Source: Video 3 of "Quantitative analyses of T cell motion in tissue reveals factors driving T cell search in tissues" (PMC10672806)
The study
The authors track T cells in several mouse tissues (lymph node, small intestinal villi, influenza-infected lung, LPS-inflamed lung) and compare measures of their movement, such as speed, turning and area covered.

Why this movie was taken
It is the example for the LPS-inflamed lung. Adoptively transferred CD8+ effector T cells (green) are imaged by two-photon microscopy in a lung removed from an LPS-treated mouse. The text says these cells were activated in vitro; Table 1 lists in vivo. Left panel: maximum projection, with white lines for the trajectories of analysed cells, axes in µm, and an hours:minutes:seconds clock at bottom left, running from 00:00:00 to 02:46:33. Right panel: 3D plot of cell positions (green circles) and trajectories (blue lines), with the volume rotating during replay, so rotation there is not cell movement; this panel is black in the first and last frames. The LPS-lung data have 90 s time steps.

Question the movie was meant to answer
How do effector CD8+ T cells move within LPS-inflamed lung tissue over time?

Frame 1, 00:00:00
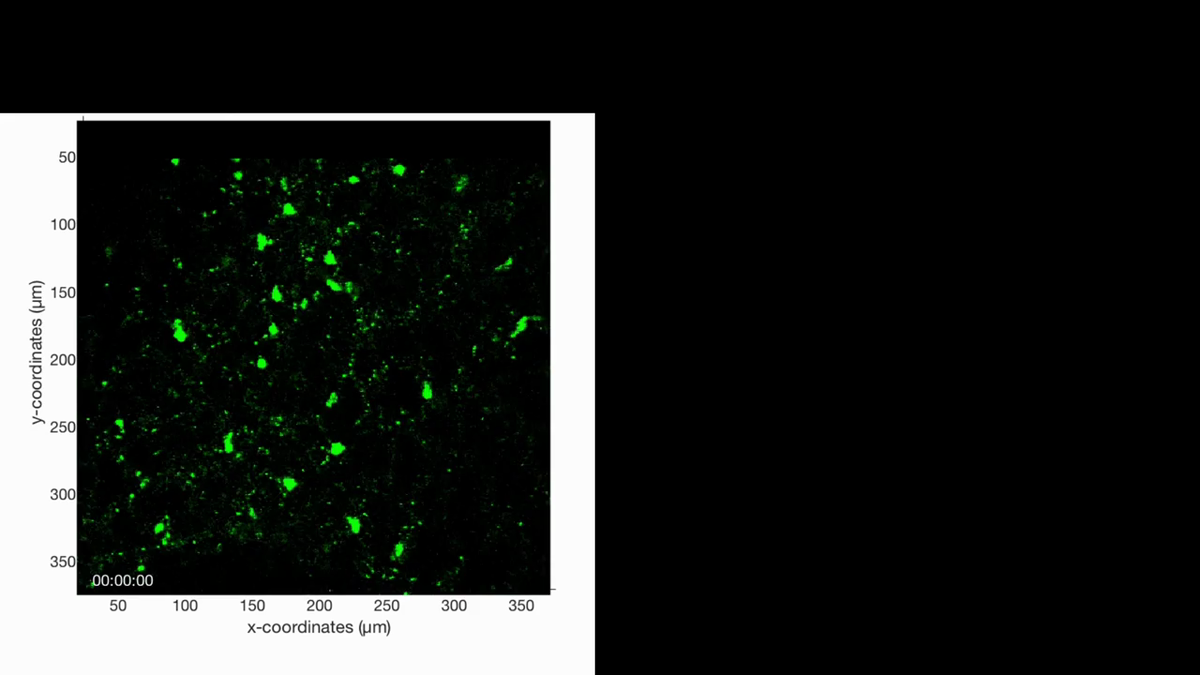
Effector CD8+ T cells sit scattered through the wall tissue of an inflamed mouse lung, a thin mesh of alveolar septa, capillaries and larger vessels wrapped around airspaces. LPS, a bacterial cell-wall component, is sensed through TLR4; in lung generally, this makes epithelium, macrophages and endothelium release cytokines and chemokines and display adhesion molecules, which recruit leukocytes. The transferred T cells were already activated, and LPS supplies inflammation but no peptide antigen for their receptors, so the movie should mainly probe how they search rather than how they engage targets. In other work, effector T cells crawl amoeboid-fashion, with actin pushing the front and Rho-kinase-driven myosin contraction pulling up the rear, and in inflamed lung they alternate between moving and pausing.

Roughly two dozen cells are visible, mostly separate rather than massed in one cluster. Many are compact, around 10 µm across, while others are elongated or bear a protrusion, so some are probably polarised for crawling and others rounded or paused. A single time point cannot tell which are moving, and no tracks are drawn yet. The septa, vessels and airspaces are unlabelled, so the dark gaps cannot be assigned to any of them; the fine specks are too small to be whole T cells.

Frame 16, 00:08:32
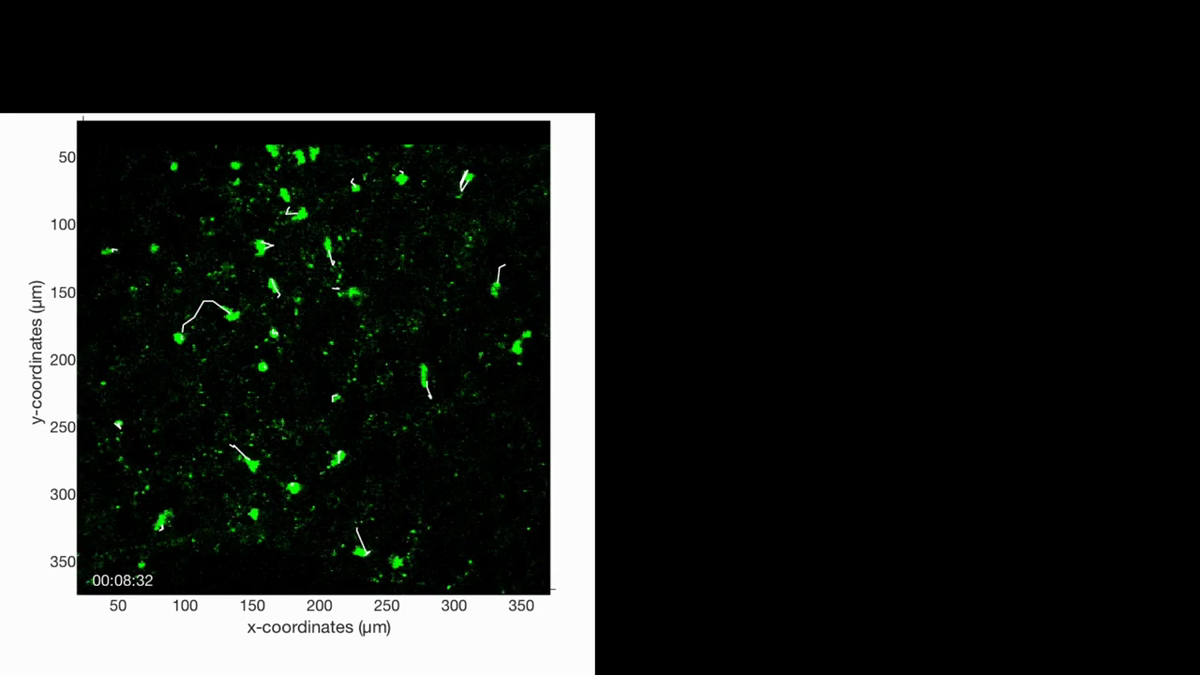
The T cells are now searching individually, and the population splits into movers and cells that stay put. The fastest starts in contact with a neighbour, so what looked like one irregular cell was probably two. It leaves as an elongated body, covers roughly 50 µm of bent path at about 6 µm/min, and its rounded neighbour stays behind. Several other round cells barely shift, so the movers' displacement is not tissue drift.

Motility also switches on and off within single cells. One cell near the field's lower edge advances about 20 µm within 4.5 minutes, then stalls; two others sit compact, then stretch out and travel. This fits the intermittent, Rho-kinase-dependent crawling reported in inflamed lung, though contractility is not measured here. Two cells double back almost along their own paths, perhaps confined by septa or vessels. Directions differ between neighbours, so no shared chemoattractant gradient is apparent. Cells appearing at the upper edge coincide with a shift of the imaged area, so they don't demonstrate recruitment.

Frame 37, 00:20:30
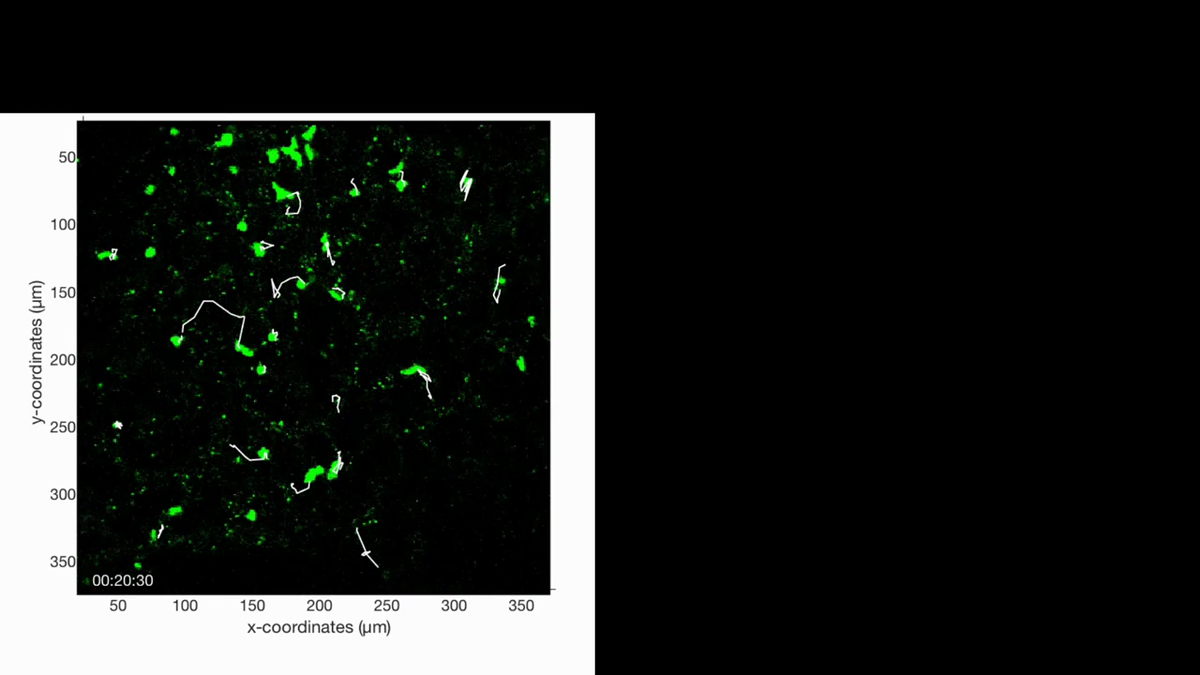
The T cells keep alternating between stalls and short runs, and pausing now looks like a state at least some can leave. The fastest cell stalls for about 5 minutes, shifts its body sideways, then runs some 20 µm at nearly right angles to its earlier path. This probably reflects a new actin-rich front forming, though tissue geometry may set the turn. A rounded cell lower in the field, almost still until about 14 minutes, then elongates and crawls up beside a neighbour. That softens my earlier split into movers and stayers, although several round cells still hardly move.

Other cells shuttle: one repeatedly covers the same short line, and another retraces its path, then stretches back the way it came. Such reversals fit confinement to narrow tissue paths, but the structures are unlabelled. Cells that fade or appear mid-field probably crossed the imaged depth; death or fresh recruitment cannot be inferred.

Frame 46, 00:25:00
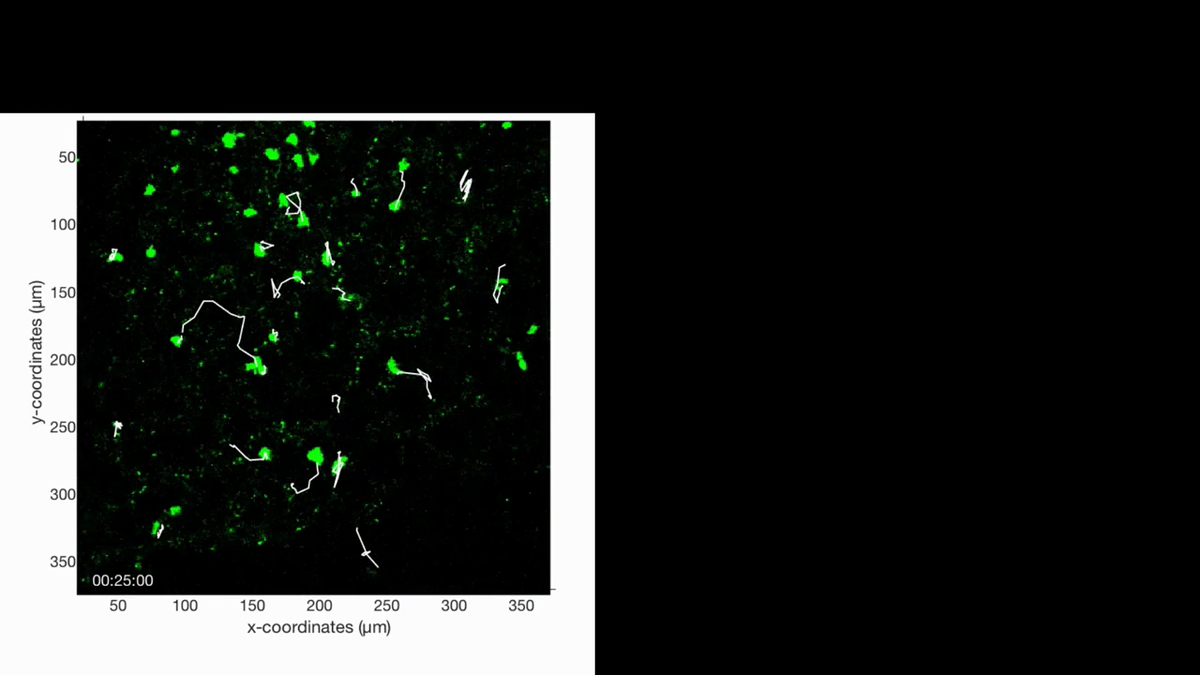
The T cells now run briefly, meet or leave neighbours, and stop again. The fastest cell crawls about 15 µm into a rounded cell, and the two stay in contact for the last 90 s or more. This could be an ordinary collision or brief adhesion; no supplied antigen explains it, and the projection cannot prove they touch in depth.

Elsewhere contacts come apart. One cell leaves its partner, covers some 17 µm in 3 minutes, then stalls. A bulky irregular body resolves into two cells, one tracing back around its own loop; separation of overlapping cells is likelier than division, since no mitotic rounding is seen.

Shape follows motility: an elongated crawler near the middle of the field advances, compacts, then bends as its leading part swings sideways while displacement nearly stops. Actin is probably building a new front before the rear detaches. A lower cell similarly rounds up after its run, while its neighbour goes out and back over about 14 µm, strengthening the case for confined, repeated local searching.

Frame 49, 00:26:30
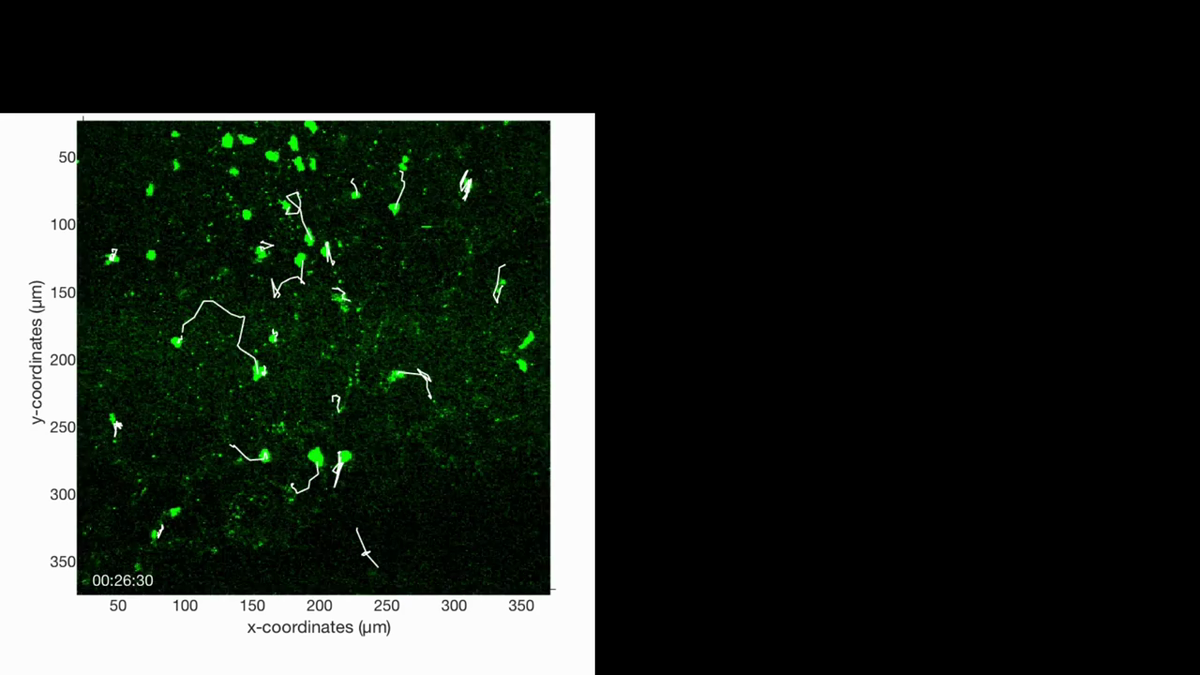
The T cells are still searching in short bursts, and two of them now start runs near one another but in roughly opposite directions. One leaves its partner behind and covers about 14 µm in 90 s; the other turns sharply and runs about 12 µm toward it. At 8-9 µm/min these bursts match or exceed the earlier fast run, and the opposed headings again give no sign of a shared gradient, though local cues can't be excluded.

The crawler near mid-field does not run where its leading part had swung. That extension is gone and the cell lies dimmer and irregular along its old path, so the new front I proposed was probably a protrusion that failed to anchor, or the cell shifted in depth.

Near the right edge, one compact cell stretches to about 15 µm while its elongated neighbour shortens, so polarity is set cell by cell. The fastest cell remains against its rounded neighbour, now 3 minutes or more, still too brief to call stable adhesion.

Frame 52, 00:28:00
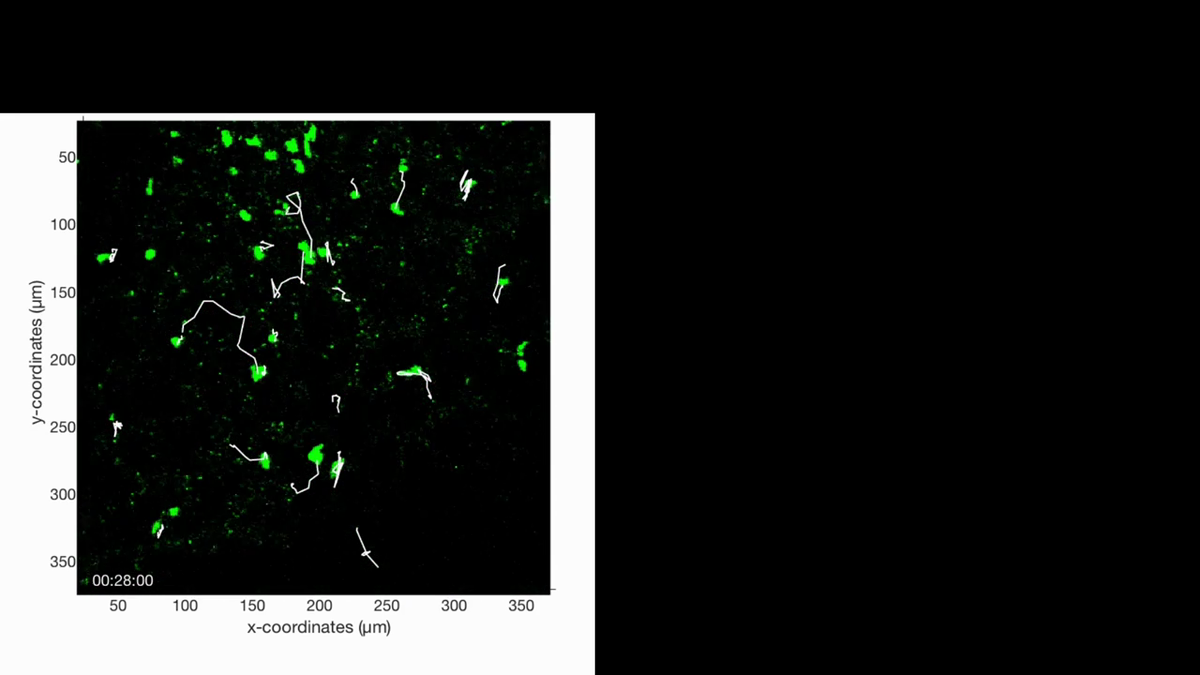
The two T cells that set off toward each other now meet and partly pass side by side, one advancing about 13 µm and the other about 10 µm in 90 s. Neither visibly stalls at the encounter. They may be using the same tissue passage in opposite directions, which suggests a route wide enough for two cells, though they could also be at different depths.

The mid-field crawler reverses about 13 µm along its own path. It therefore stayed motile, and its dim, irregular shape was probably a turning phase in which front and rear were being reassigned. A lower cell again slides back about 10 µm along the short line it has been shuttling on, further support for confinement. Its large neighbour extends a small protrusion without travelling, so protruding alone does not produce movement.

The fastest cell stays against its rounded neighbour, now at least 4.5 minutes. The background drops across the whole field, so the faint cells that vanish cannot be read as departures or deaths.

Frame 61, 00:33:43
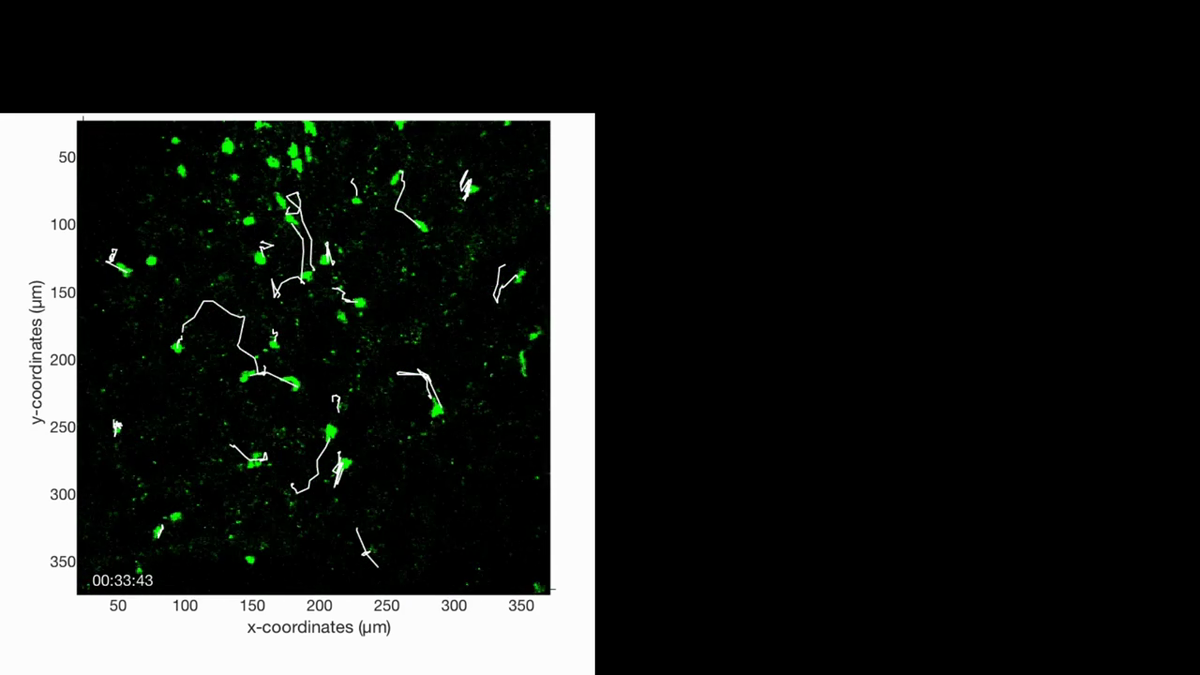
The T cells turn from contacts and pauses back to crawling, mostly along routes already used. The fastest cell and its rounded neighbour separate after at least 7.5 minutes together and end about 35 µm apart, so their contact was transient and probably not a lasting synapse. Which one ran farther is unclear because they overlapped.

The opposed pair finish trading places along parallel paths: one pauses, then continues, while the other slows. This strengthens the idea of a shared tissue passage. The mid-field crawler turns again and runs roughly 20 µm in under 3 minutes, back down its old route and slightly beyond.

The large lower cell advances about 13 µm in 90 s where its small protrusion had pointed, then slows. I read that protrusion too negatively; it was probably the new front, extended before the body followed.

A faded tracked cell reappears at its track's end, supporting depth or signal loss over death. Even the stationary cells shift about 5 µm together late on, so such small displacements are drift.

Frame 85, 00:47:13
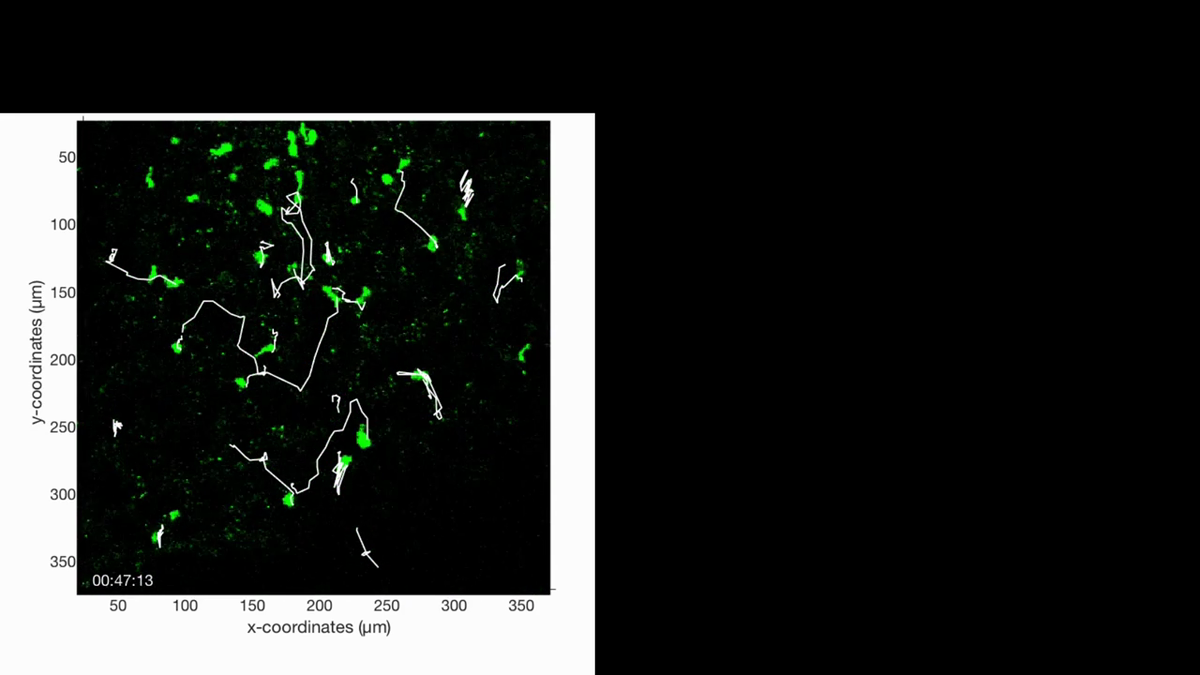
The T cells now combine sustained exploration with local back-and-forth searching. The fastest cell turns roughly at right angles, then crawls some 70 µm into new tissue in about 12 minutes, near 6 µm/min, while its former partner stays almost still. It was therefore the cell that ran after their contact. The run keeps one general heading, so it depends on persistence rather than higher speed; stable front-rear polarity or a tissue passage could maintain it.

The large lower cell bends, makes a U-turn and descends beside its outward path. Another lower cell runs about 30 µm to where that cell's track began, then stalls for at least 6 minutes, suggesting that both could reach the same path or pause site. Two cells again reverse along old routes, favouring confinement.

Elsewhere, a crawler meets a round cell, pauses, then leaves, another transient contact. A mid-field cell stretches a long process but hardly travels, so extension and rear advance can be uncoupled.

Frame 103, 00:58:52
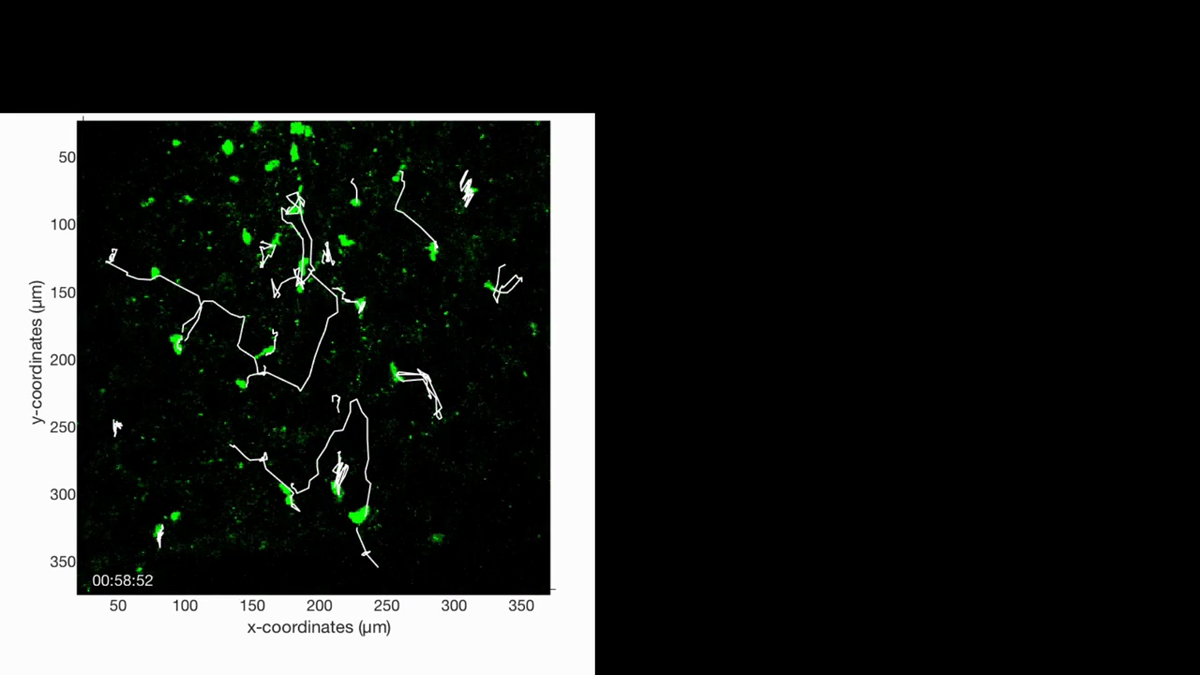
The T cells again switch from runs to stalls, and different cells increasingly seem to use the same routes. A crawler coming from the left turns sharply where it meets the fastest cell's early path, then follows that path backwards for about 30 µm as an elongated body, ending against the rounded cell the fastest cell had first left. A shared passage probably channels both. Local attraction to that rounded cell is possible, but only one approach is seen.

The fastest cell ends its long run after about 25 µm more, then stays some 7 minutes in a crowded spot others have visited, so its persistence was temporary. The large lower cell covers about 60 µm: it widens sideways near the shuttling cell, nearly halts for 3 minutes, then advances about 15 µm in 90 s, consistent with contractility or adhesion being reset between bursts.

The shuttling cell slides back down its line, while another lower cell branches, ventures about 10 µm and returns, probably sampling before choosing a front. The mid-field cell with a long process still hardly travels.

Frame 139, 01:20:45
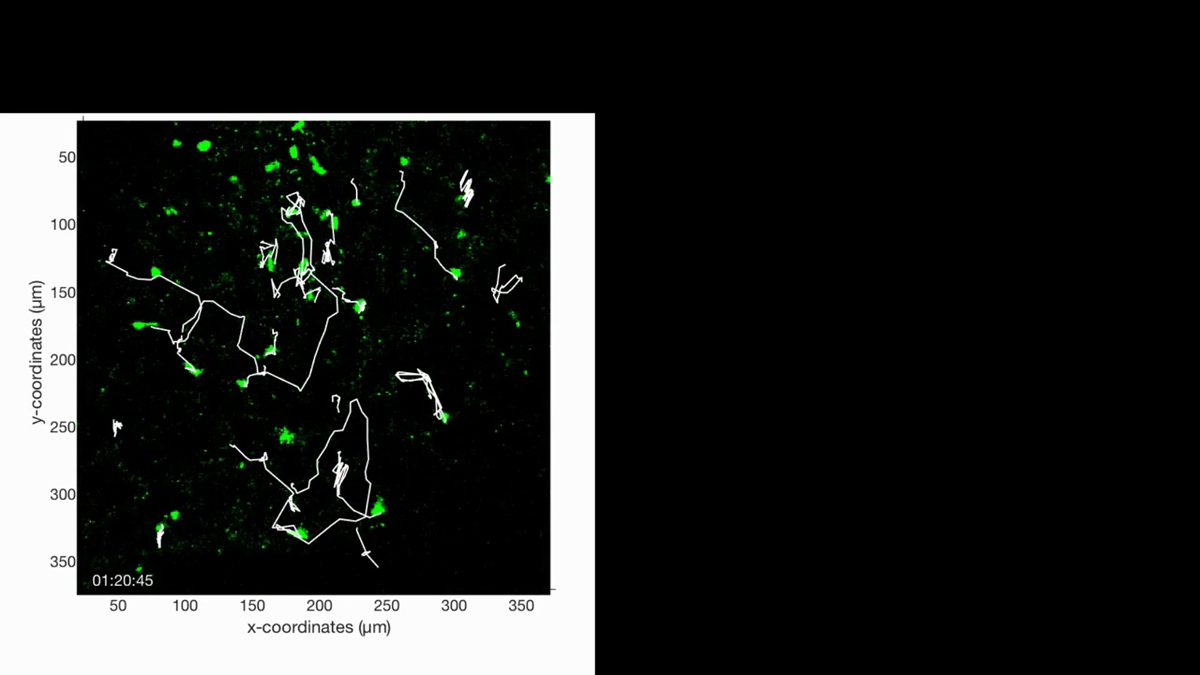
The T cells show that neither confinement nor arrest is permanent. The shuttling cell and the large lower cell overlap at 01:00:22; one body then runs on, while the other stays on the short line for about 10 minutes, stretches off its lower end and relocates about 30 µm onto the large cell's former path, then settles. The runner is now the smaller body, about 70 against 110 µm², the reverse of before, so the two may have exchanged roles at the overlap. Either way, the shuttler leaves a line it had held for nearly an hour: the confinement I inferred was a long local phase, not a closed space.

The rounded cell and the crawler against it part in opposite directions, one ending as a roughly 20 µm-long body. The rounded cell can therefore repolarise, and this contact, too, was temporary.

Fixed routes still matter: the cell on the bent path retraces some 50 µm around the same corner in about 13 minutes, then stalls, as a narrow passage would impose.

The running body reaches its lower neighbour's region. Their tracks converge during a longer recording gap, so I cannot say which cell then stalls and doubles back, and which explores upward, elongated. The fastest cell's former partner remains still.

